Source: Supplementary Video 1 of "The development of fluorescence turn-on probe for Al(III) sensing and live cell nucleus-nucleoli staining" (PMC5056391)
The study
The authors made a small salen-type organic ligand, L1, and its aluminium complex, called 1. They test L1 as a fluorescent sensor for Al3+ and examine how complex 1 behaves as a fluorescent dye in cultured human cancer cells, using confocal microscopy.

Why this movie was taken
It is a test of the dye under repeated laser exposure inside cells. MCF-7 human breast cancer cells were given complex 1 and scanned up to 450 times, with the 405 nm and 488 nm lasers fired at every scan. Left panel: green fluorescence, presumably from complex 1 (elsewhere in the paper, 488 nm excitation and 500-550 nm emission). Right panel: a grey transmitted-light view of the same field. The paper calls it a dual channel emission video, but no separate blue panel is seen in the frames supplied. Dye concentration for this movie, time between scans, delay after adding dye and scale are not given. Many file frames are repeats.

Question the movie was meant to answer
How do the brightness and distribution of the fluorescence in the cells behave over repeated laser scanning?

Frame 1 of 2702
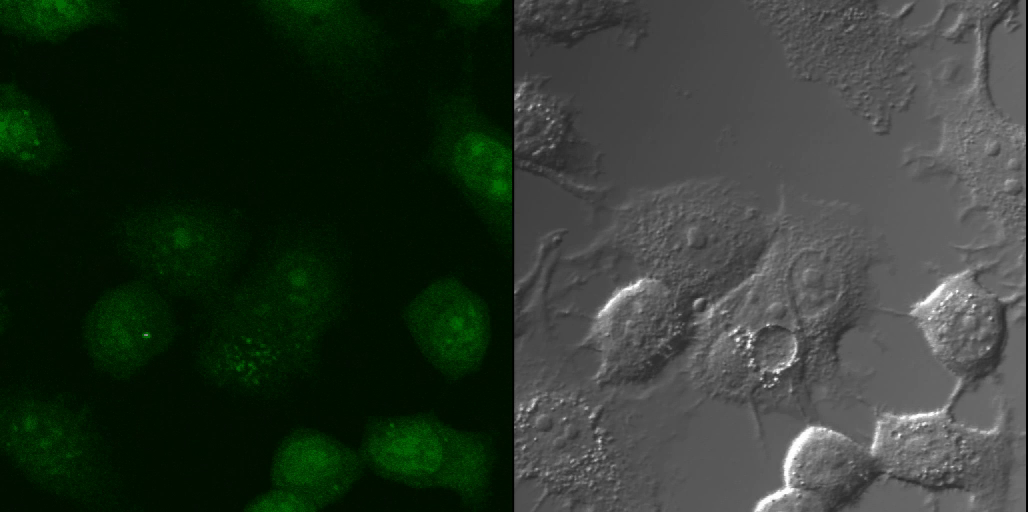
These MCF-7 breast cancer cells have taken up complex 1, a small aluminium-salen dye that appears able to enter the nucleus as well as the cytoplasm. Each cell's signal depends on how much dye it holds, what the dye binds to, and how much of it light has destroyed. Repeated 405 and 488 nm scans will test all three: excited dye can bleach, move between compartments, or generate reactive oxygen that damages membranes and so redistributes the dye.

At the start, the cells hold dim, diffuse dye against dark medium, so the dye is concentrated in cells or fluoresces mainly when bound there. Nucleoli, recognisable in transmitted light as round bodies inside nuclei, stand out in several cells, probably because their dense RNA and protein retain the dye. In the central spread cell, fluorescent puncta lie over a large vacuole as well as among the refractile granules around it. These could be lysosomes, endosomes or lipid droplets; a different aluminium-salen dye is delivered to lysosomes in HeLa cells (PMC5892405), and some autofluorescence is possible. The rounded cells look brighter than the flat ones, probably in part because their thicker bodies fill the optical section.

The cells look largely intact: most remain attached, some by thin processes, with clear nuclei and no obvious blebbing. The vacuole and rounded cells may reflect mild stress or ordinary variation in culture.

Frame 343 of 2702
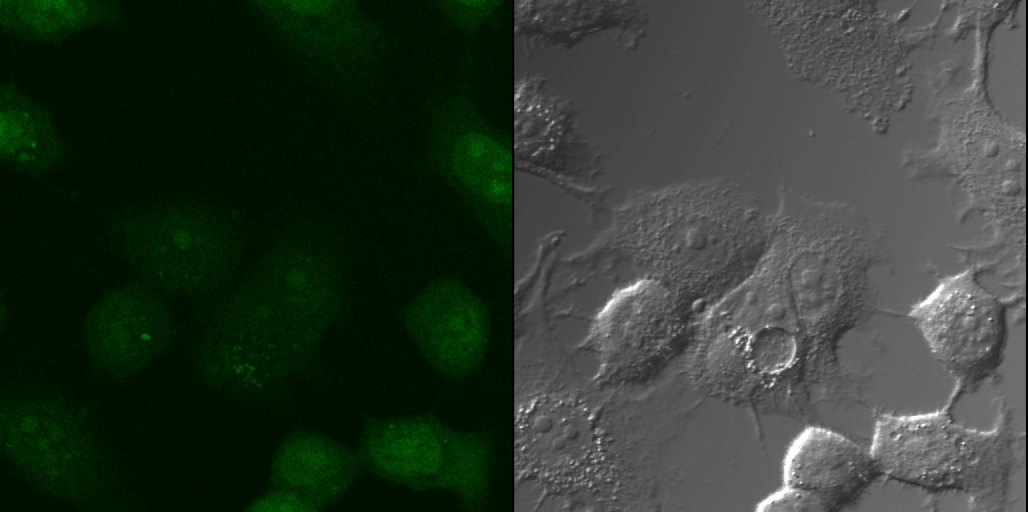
The dye pool in these cells dims early, then partly recovers. Nuclear signal falls by about a third over the first 20 to 30 scans, stays low, then rises by the end without fully regaining its starting level; cytoplasm falls by roughly a quarter to a third and also turns up. Early loss fits bleaching of the most exposed or least protected dye, or a shift into a reversible dark state, but bleaching alone cannot explain a rise. Dye entering from the medium, return from the dark state, or movement into a more emissive environment could contribute. The transmitted view does not darken with the fluorescence, which argues weakly against falling laser power.

Nucleoli lose some of their contrast, most clearly in the rounded cell at the right, so their dye may bleach or unbind. The granules split into two groups. The brightest cluster, at the vacuole's edge, nearly keeps its signal, suggesting protected dye or stable autofluorescent material. The puncta inside the vacuole's outline keep changing position and grow fainter, as loose particles jostling in vacuolar fluid would if they lost dye.

The cells keep their outlines, processes and vacuole, so this exposure has caused no obvious structural injury.

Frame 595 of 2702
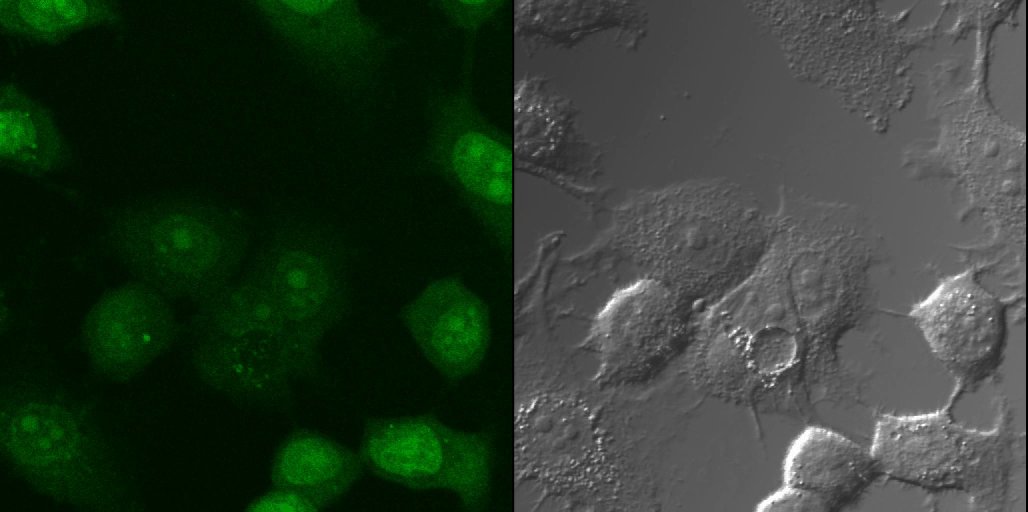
The dye signal now builds up in the nuclei of these cells, especially in nucleoli. Nuclear signal roughly doubles while cytoplasm rises by about half, and the rise is gradual and shared by flat and rounded cells: nuclei emerge as distinct bodies, and the rounded cell at the right shows several nucleoli again. A uniform laser or detector drift would not favour nuclei this way.

Dye is probably moving to nuclear sites, perhaps RNA- or protein-rich ones, or fluorescing more strongly there. One route is known for a different, cationic dye, which leaves mitochondria and binds nucleolar RNA when mitochondrial potential falls (PMC9599583); whether complex 1 does this is a guess. A brighter photoproduct is also possible. The cytoplasm, brightening around the vacuole, now outlines it as a dark gap, so the vacuole's fluid does not take up much dye; a small focus shift could add to this.

The brightest granules at the vacuole's edge brighten too, so they are not visibly emptying into the nucleus. Faint puncta still shift about inside the vacuole.

The nucleolar loss noted earlier was therefore not permanent bleaching of those sites. Cell outlines and processes stay intact, without blebbing.

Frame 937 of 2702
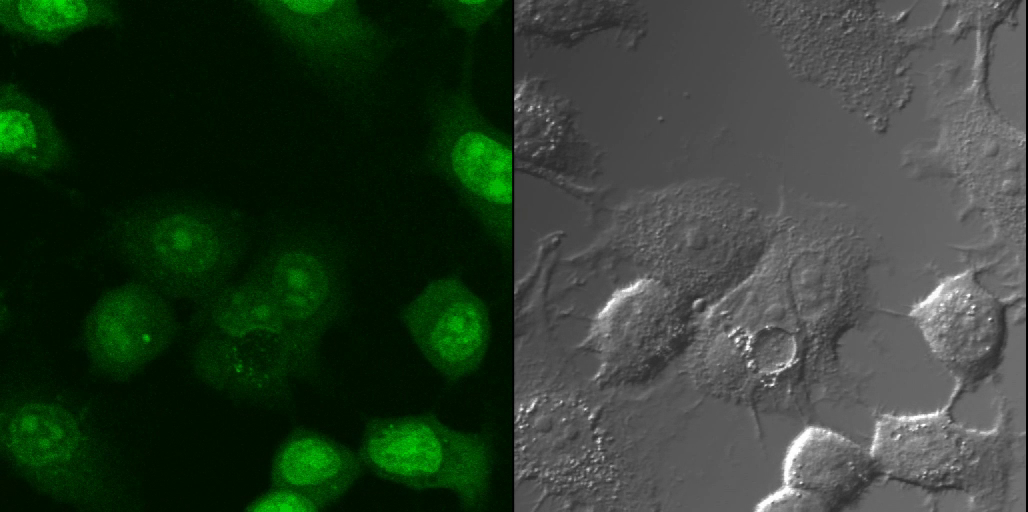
The nuclei keep gaining complex 1 signal, by roughly a third to a half, so any bleaching is now outpaced by dye arriving, binding more tightly or becoming more emissive. In rounded cells the gain slows toward the end, as it would if binding sites or the available dye were running out. In flat cells it pauses midway and then resumes, so the supply is not exhausted everywhere. In the rounded cell at the right, the nucleus separates sharply from dimmer cytoplasm, and its bright nucleoplasm is broken by small dark pockets, suggesting uneven binding to nuclear material. In the cell with the vacuole, a faint curved rim appears along the nuclear edge facing it, possibly nuclear envelope or adjacent membrane.

The brightest granules at the vacuole's edge remain discrete and brighten further, which weakens the idea that they supply the nuclear dye. Transmitted-light detail is nearly unchanged, making a large focus shift less likely, although thin flat cells and the medium dim and recover together midway, as a small instrument or focus drift would make them. Slow uptake or redistribution could occur without light; this field has no unscanned control. The cells still show no blebbing or retraction.

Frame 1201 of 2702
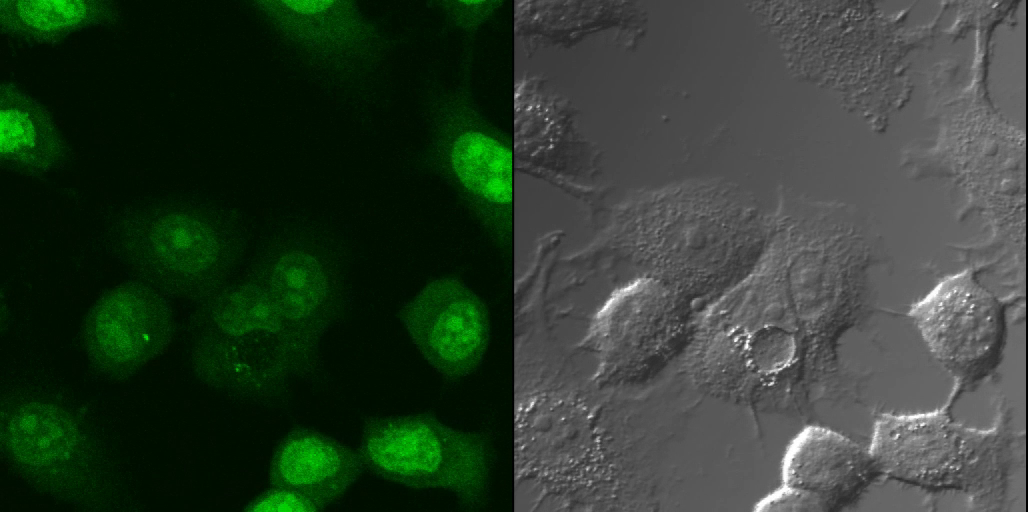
The nuclear pool of complex 1 is still growing, but only by about 5 to 10 percent, so gain and loss of emissive dye are now close to balance. Nuclei and nucleoli hold their brightness with small fluctuations, which fits nuclear sites filling up or free dye running low, without proving either.

Cytoplasm of the thin, spread cells dims slightly toward the end, by about a tenth, together with the medium between cells, whereas cytoplasm of the rounded cells hardly changes. A similar dip affected the same thin regions earlier. Because cell-free medium shares it, a slow wandering of focus or detection is likelier than bleaching or capture of cytoplasmic dye by the nucleus; a thin cell would be most sensitive to it.

The granules of the vacuolated cell diverge. Several weaker ones near the vacuole fade, while the brightest cluster at its edge gains a little. The fading brings no matching jump in the nucleus, so bleaching or movement out of the section is likelier than large-scale transfer.

The vacuole, processes and cell outlines persist, and nuclei show no obvious shrinkage or condensation, so the dye's nuclear retention is not accompanied by visible cell death.

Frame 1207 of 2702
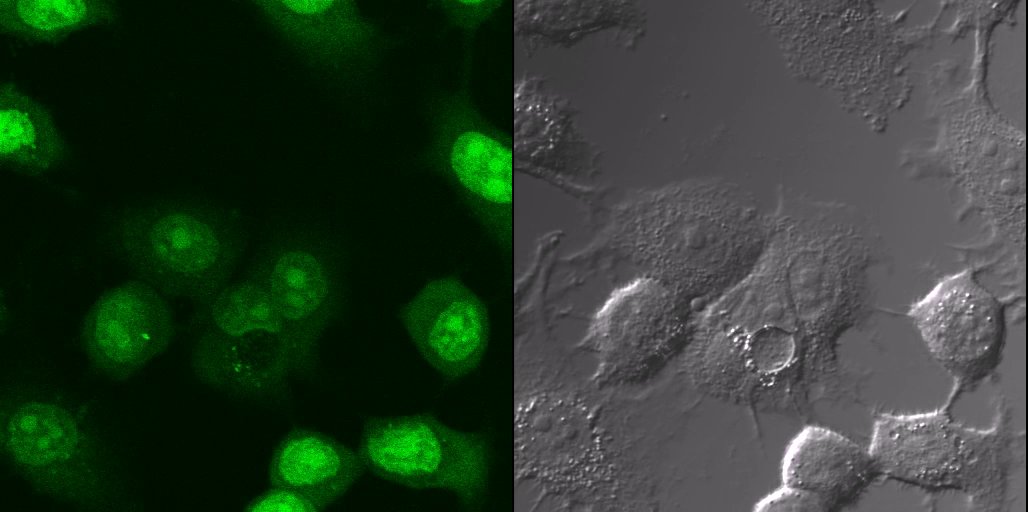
The cells show no clear biological change over this very short interval. Complex 1 stays concentrated in nuclei and nucleoli, with dimmer cytoplasm and a few discrete granules beside the vacuole. Between one scan and the next, about 200 scans in, nuclear signal jumps by about a fifth and cytoplasm by about a tenth in flat and rounded cells alike, and then holds. The transmitted view changes tone and the fluorescence becomes grainier at the same instant, so this is most likely the join between two recordings with different detection or encoding, not dye arriving.

The larger jump in nuclei could come from the display expanding brighter values more. A pause with the lasers off is also possible, since dye could have accumulated or recovered in the nucleus during it; the length of any pause is unknown. Brightness before and after this point should therefore not be compared as one continuous scale. The nuclear preference itself was already present before the join, so it does not depend on it. Cell outlines, processes and the vacuole are unchanged, with no new sign of light damage.

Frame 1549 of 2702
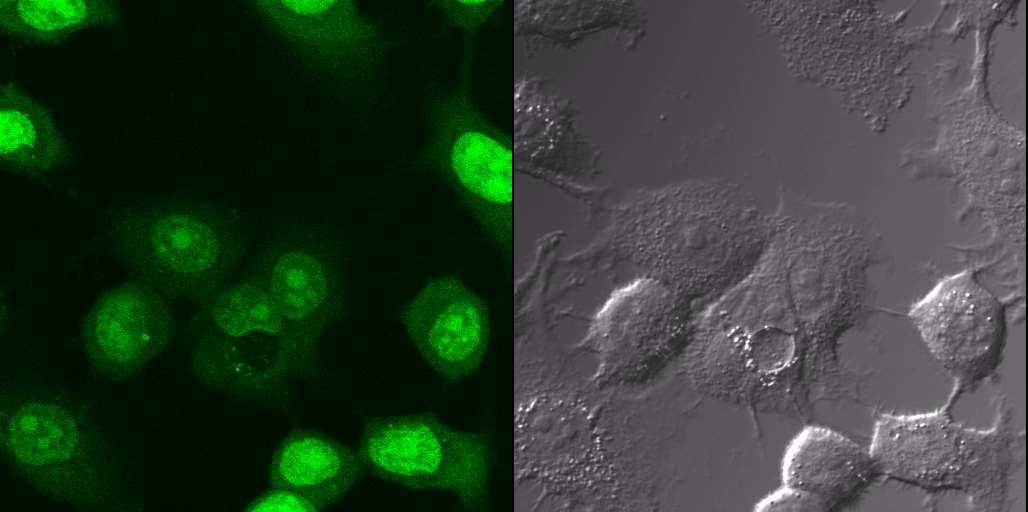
Complex 1 first loses and then regains nuclear signal. Nuclei dim by about 5 to 10 percent over the first 15 scans or so, then climb to end about 10 to 25 percent above where they began, with the flat and vacuolated cells gaining most. The dip resembles the loss at the very start of scanning and again comes as a recording begins, which suggests a fraction of dye that light darkens quickly and that recovers or refills when lasers are off. The transmitted view does not darken over the dip, so falling laser power is a weaker explanation. Cytoplasm of thin cells also swings with the medium, so part of the rise there is probably focus. The small dark pockets in the nucleus of the rounded cell at the right persist, so binding remains uneven rather than smearing through the nucleoplasm.

Nuclear boundaries become more distinct: the rim facing the vacuole strengthens, and the flat cell at the lower left shows a clearer nuclear outline. Dye may be associating with nuclear-envelope membranes or peripheral chromatin, although a small focus change could also sharpen these edges.

The bright granules at the vacuole's edge hold their signal, so they keep dye that light does not readily destroy. The cells retain their shape and attachments, with no visible blebbing or nuclear shrinkage.

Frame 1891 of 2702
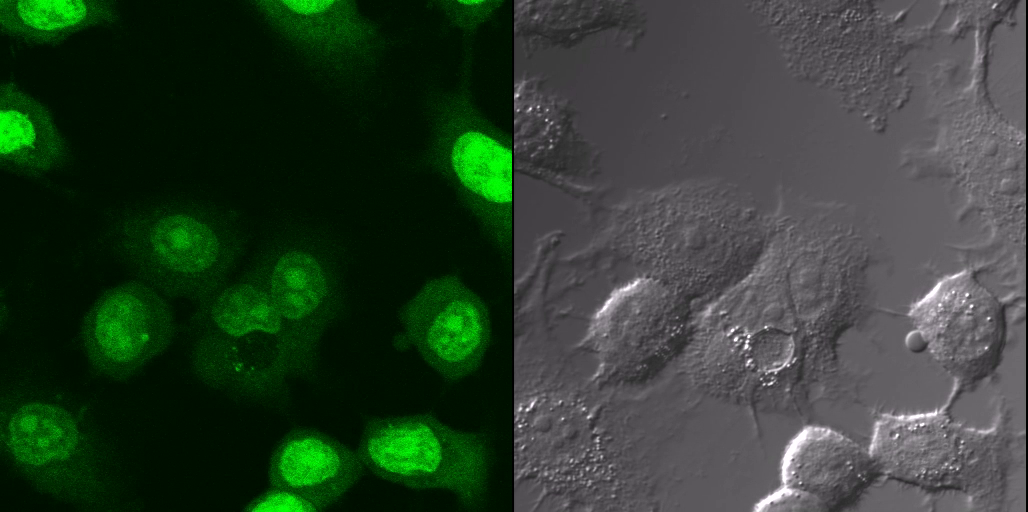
The rounded cell at the right has begun to bleb, the first clear structural change under repeated scanning. Its edge is smooth until late in the interval, when a small bulge appears on the side facing the vacuolated cell and grows into a nearly spherical, granule-free bleb. In other cells, this happens when plasma membrane separates from a weakened actin cortex and internal pressure drives cytosol outward. The bleb's weak, even complex 1 signal fits diluted cytosol or a thin body only partly within the optical section, not membrane rupture.

Light-generated reactive oxygen could have damaged the cortex or membrane, but dye toxicity or spontaneous blebbing is also possible; the other cells show no comparable bleb and there is no unscanned control. This cell's nucleus keeps its size, bright nucleoli and dark pockets, so blebbing alone does not establish death.

Elsewhere, nuclear dye remains essentially steady, so stable fluorescence does not guarantee an undamaged cell.

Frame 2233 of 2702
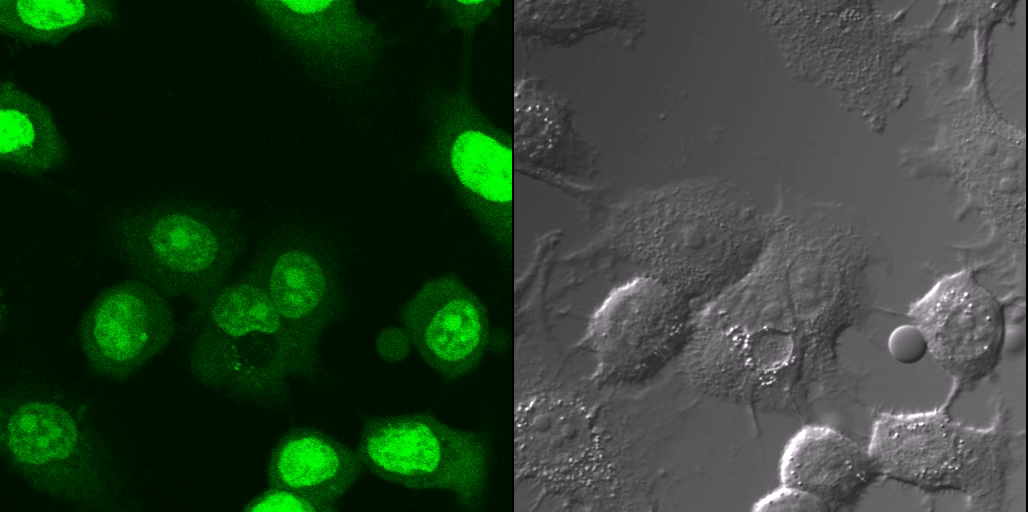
The rounded cell at the right keeps pushing out its bleb without retracting it, so its cortex is probably not being rebuilt beneath the detached membrane. Ordinary blebs rebuild an actin cortex and are drawn back over about one to two minutes (PMC4632591); scan timing is unknown here, but growth continues across the whole interval. The bleb's diameter increases about 1.8-fold, roughly a five- to sevenfold volume increase if spherical. Its diameter grows ever more slowly while its volume rises at a nearly constant rate, as expected from a steady inflow of cytosol, water, or both. A second, blurred bulge spreads from the opposite side of the same cell and also holds dye, which favours a cell-wide weakness over one local tear.

Weak complex 1 signal fills the bleb evenly, close to the cytoplasm's level, while granules stay out. The membrane therefore still encloses soluble contents. The nucleus does not collapse; it enlarges by about 7 percent in outline area, which could be swelling as water enters, or a slight focus change.

From about the middle of the interval, a blurred swelling also grows above the lower rounded cell, probably a bleb out of focus. Flat cells keep their outlines, and their nuclei gain a further fifth or so of signal, so dye is still accumulating or brightening while damage spreads. Photodamage is plausible, but dye toxicity remains unexcluded.

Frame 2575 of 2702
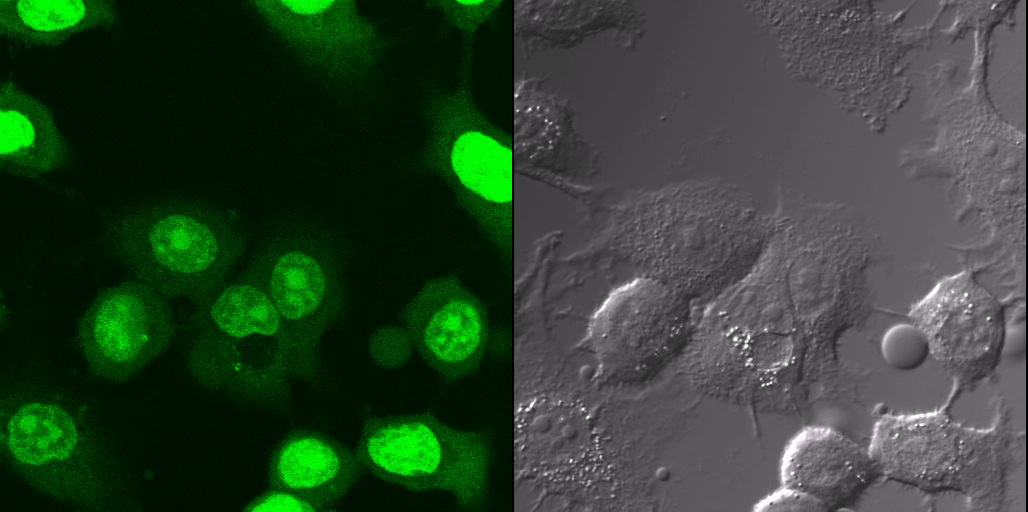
Blebbing is spreading to more of these cells, so the cortical weakness is no longer confined to the rounded cells. A small sphere grows near the thin margin of the lower-left flat cell, another appears later at the base of the rounded cell left of the vacuolated one, and two more arise near the end: one in the gap between that rounded cell and the vacuolated cell, and one above the lower-right cell. This staggered onset fits accumulating injury, with cells crossing a threshold at different times. Light-generated reactive oxygen or dye toxicity could both do this.

The original bleb's diameter rises by about a fifth, which is still a volume gain of some 70 percent, so inflow has slowed only modestly. It keeps its even, weak complex 1 signal, so its membrane probably still encloses cytosol. That cell's nucleus has stopped gaining dye, whereas the flat cells' nuclei gain another 15 to 20 percent; its supply of free dye may be running low or its nuclear sites may be full.

In the vacuolated cell, the vacuole's edge facing the nucleus flattens, the nuclear notch becomes shallower and the nucleus enlarges in outline. The nucleus may be swelling against the vacuole, or the vacuole may be losing volume and pressing less; a slight focus change is possible. Nuclei retain their dye without collapsing, so nuclear signal still fails to report the damage.

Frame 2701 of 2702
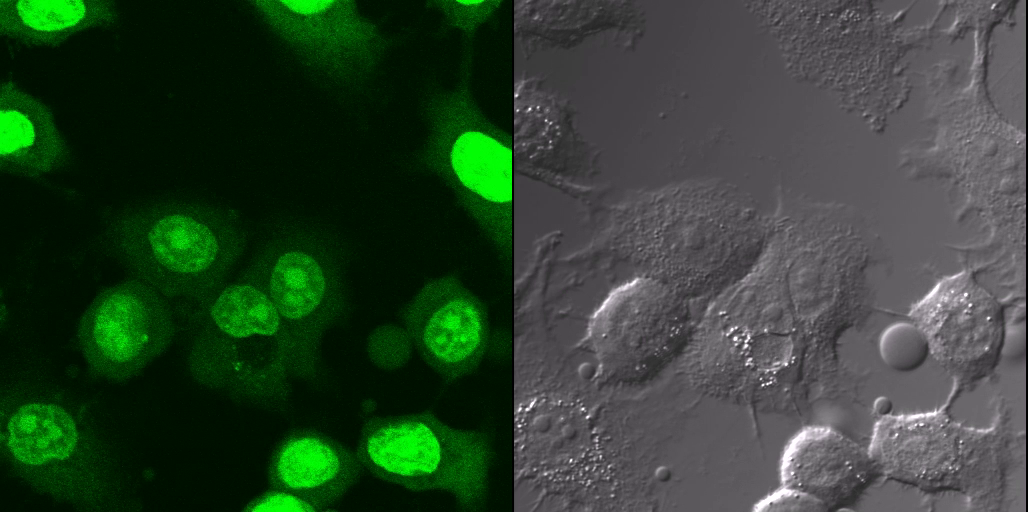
Blebbing continues at sites already weakened, with no further site clearly starting. The small sphere above the lower-right cell becomes a smooth, granule-free bleb with weak, even complex 1 signal. The bleb in the gap between the left rounded cell and the vacuolated cell expands until it nearly fills the space, and then takes on a flattened outline against its neighbours. Both are probably filled with cytosol still held by membrane. The bleb at the base of that rounded cell enlarges slightly, while the one near the lower-left flat cell hardly changes. The original bleb gains only a few percent in diameter, but on a sphere this large that means its volume is still rising at nearly the previous rate, so there is no sign that pressure or membrane supply has run out. None retracts, so cortical repair still appears ineffective.

Nuclei and nucleoli keep their dye and do not shrink. The notch beside the vacuole stays shallow, with no further large change.

The movie therefore ends with nuclear signal well above its starting level despite repeated excitation, showing sustained emission and redistribution but not harmless imaging. Without unscanned or dye-free controls, light damage and dye toxicity cannot be separated.

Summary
Complex 1 enters these MCF-7 cells and stains cytoplasm, granules and nuclei. At frame 1 the signal is dim and diffuse, with nucleoli faintly picked out. Nuclear signal falls by about a third in the first 20 to 30 scans, then climbs, reaching 2.2 to 3.1 times its start by frame 1201. There, after scan 200, two recordings appear to be joined: brightness, grain and the tone of the transmitted view change at once. After the join nuclei dip again briefly, then rise further. Dye is probably binding nuclear RNA, protein or DNA, or emitting more strongly there. Puncta moving inside the vacuole fade, while the brightest granules at its edge keep or gain signal.

Cell structure holds until about frame 1790, roughly scan 300, when the rounded cell at the right blebs. Its bleb keeps filling at a fairly steady rate to the end, and blebs or swellings appear on several other cells by 2701. None retracts, so the cortex is probably failing, although weak, even dye inside the blebs suggests membranes still enclose cytosol. Nuclei do not collapse; the blebbing cell's nucleus enlarges slightly. No clock is shown; six file frames equal one scan.

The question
Fluorescence does not fade overall under repeated scanning: after the early dip, it rises and becomes mainly nuclear. Frames 1, 341, 937 and 1201 show this within the first recording, and 1207, 2233 and 2701 within the second, in flat and rounded cells alike. In the vacuolated cell, nucleus and cytoplasm start almost equal and end about threefold apart. The two brightest nuclei, at the field's edges, are near display saturation by the end, so their final level is a lower limit.

The movie clearly answers how brightness and distribution behave, but only partly addresses photostability. Net brightening could hide bleaching replaced by uptake, or reflect tighter binding, a brighter photoproduct or a change in detection. Levels cannot be compared directly across the join. Thin cytoplasm also rises and falls with the medium every 80 to 85 scans or so, probably through focus or instrument drift. Neither effect explains the nuclear preference. Without an unscanned field, the role of light is unknown.

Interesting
1. Nuclei gain signal over their own cytoplasm, with bright nucleoli and dark pockets, yet each recording opens with a dip. This could mean light-driven relocation, slow binding or photoactivation, plus a fraction of dye that light darkens reversibly. The enrichment is certain, the cause is not, and the second dip is only suggestive. Test it with unscanned neighbouring fields, deliberate dark pauses, RNase or DNase on fixed cells, nuclear photobleaching recovery and lifetime imaging. A dye for mitochondrial potential would test whether nuclear binding follows its loss, as for another dye (PMC9599583).

2. Several cells form smooth, persistent blebs late and at different times, while nuclear dye remains bright. The blebbing cell's nucleus stops gaining dye as flat cells' nuclei continue. This could be cumulative phototoxicity or dye toxicity, with cortical actin failing and water entering before the nucleus is lost. I am confident of the blebs but only moderately of cumulative injury. Test it with dye-free scanned and dyed unscanned cells, oxygen scavengers, an actin reporter and propidium iodide.

3. The vacuolated cell holds two kinds of puncta. Those inside the vacuole jostle and lose fluorescence, although particles still move there in transmitted light at the end; those at its edge stay bright. The first may be vacuolar contents that bleach or release dye, the second lysosomes or lipid droplets that protect or replenish it. The different fates are fairly certain, the identities are not. Test it with LysoTracker or a lipid dye, z-stacks and dye-free autofluorescence controls.

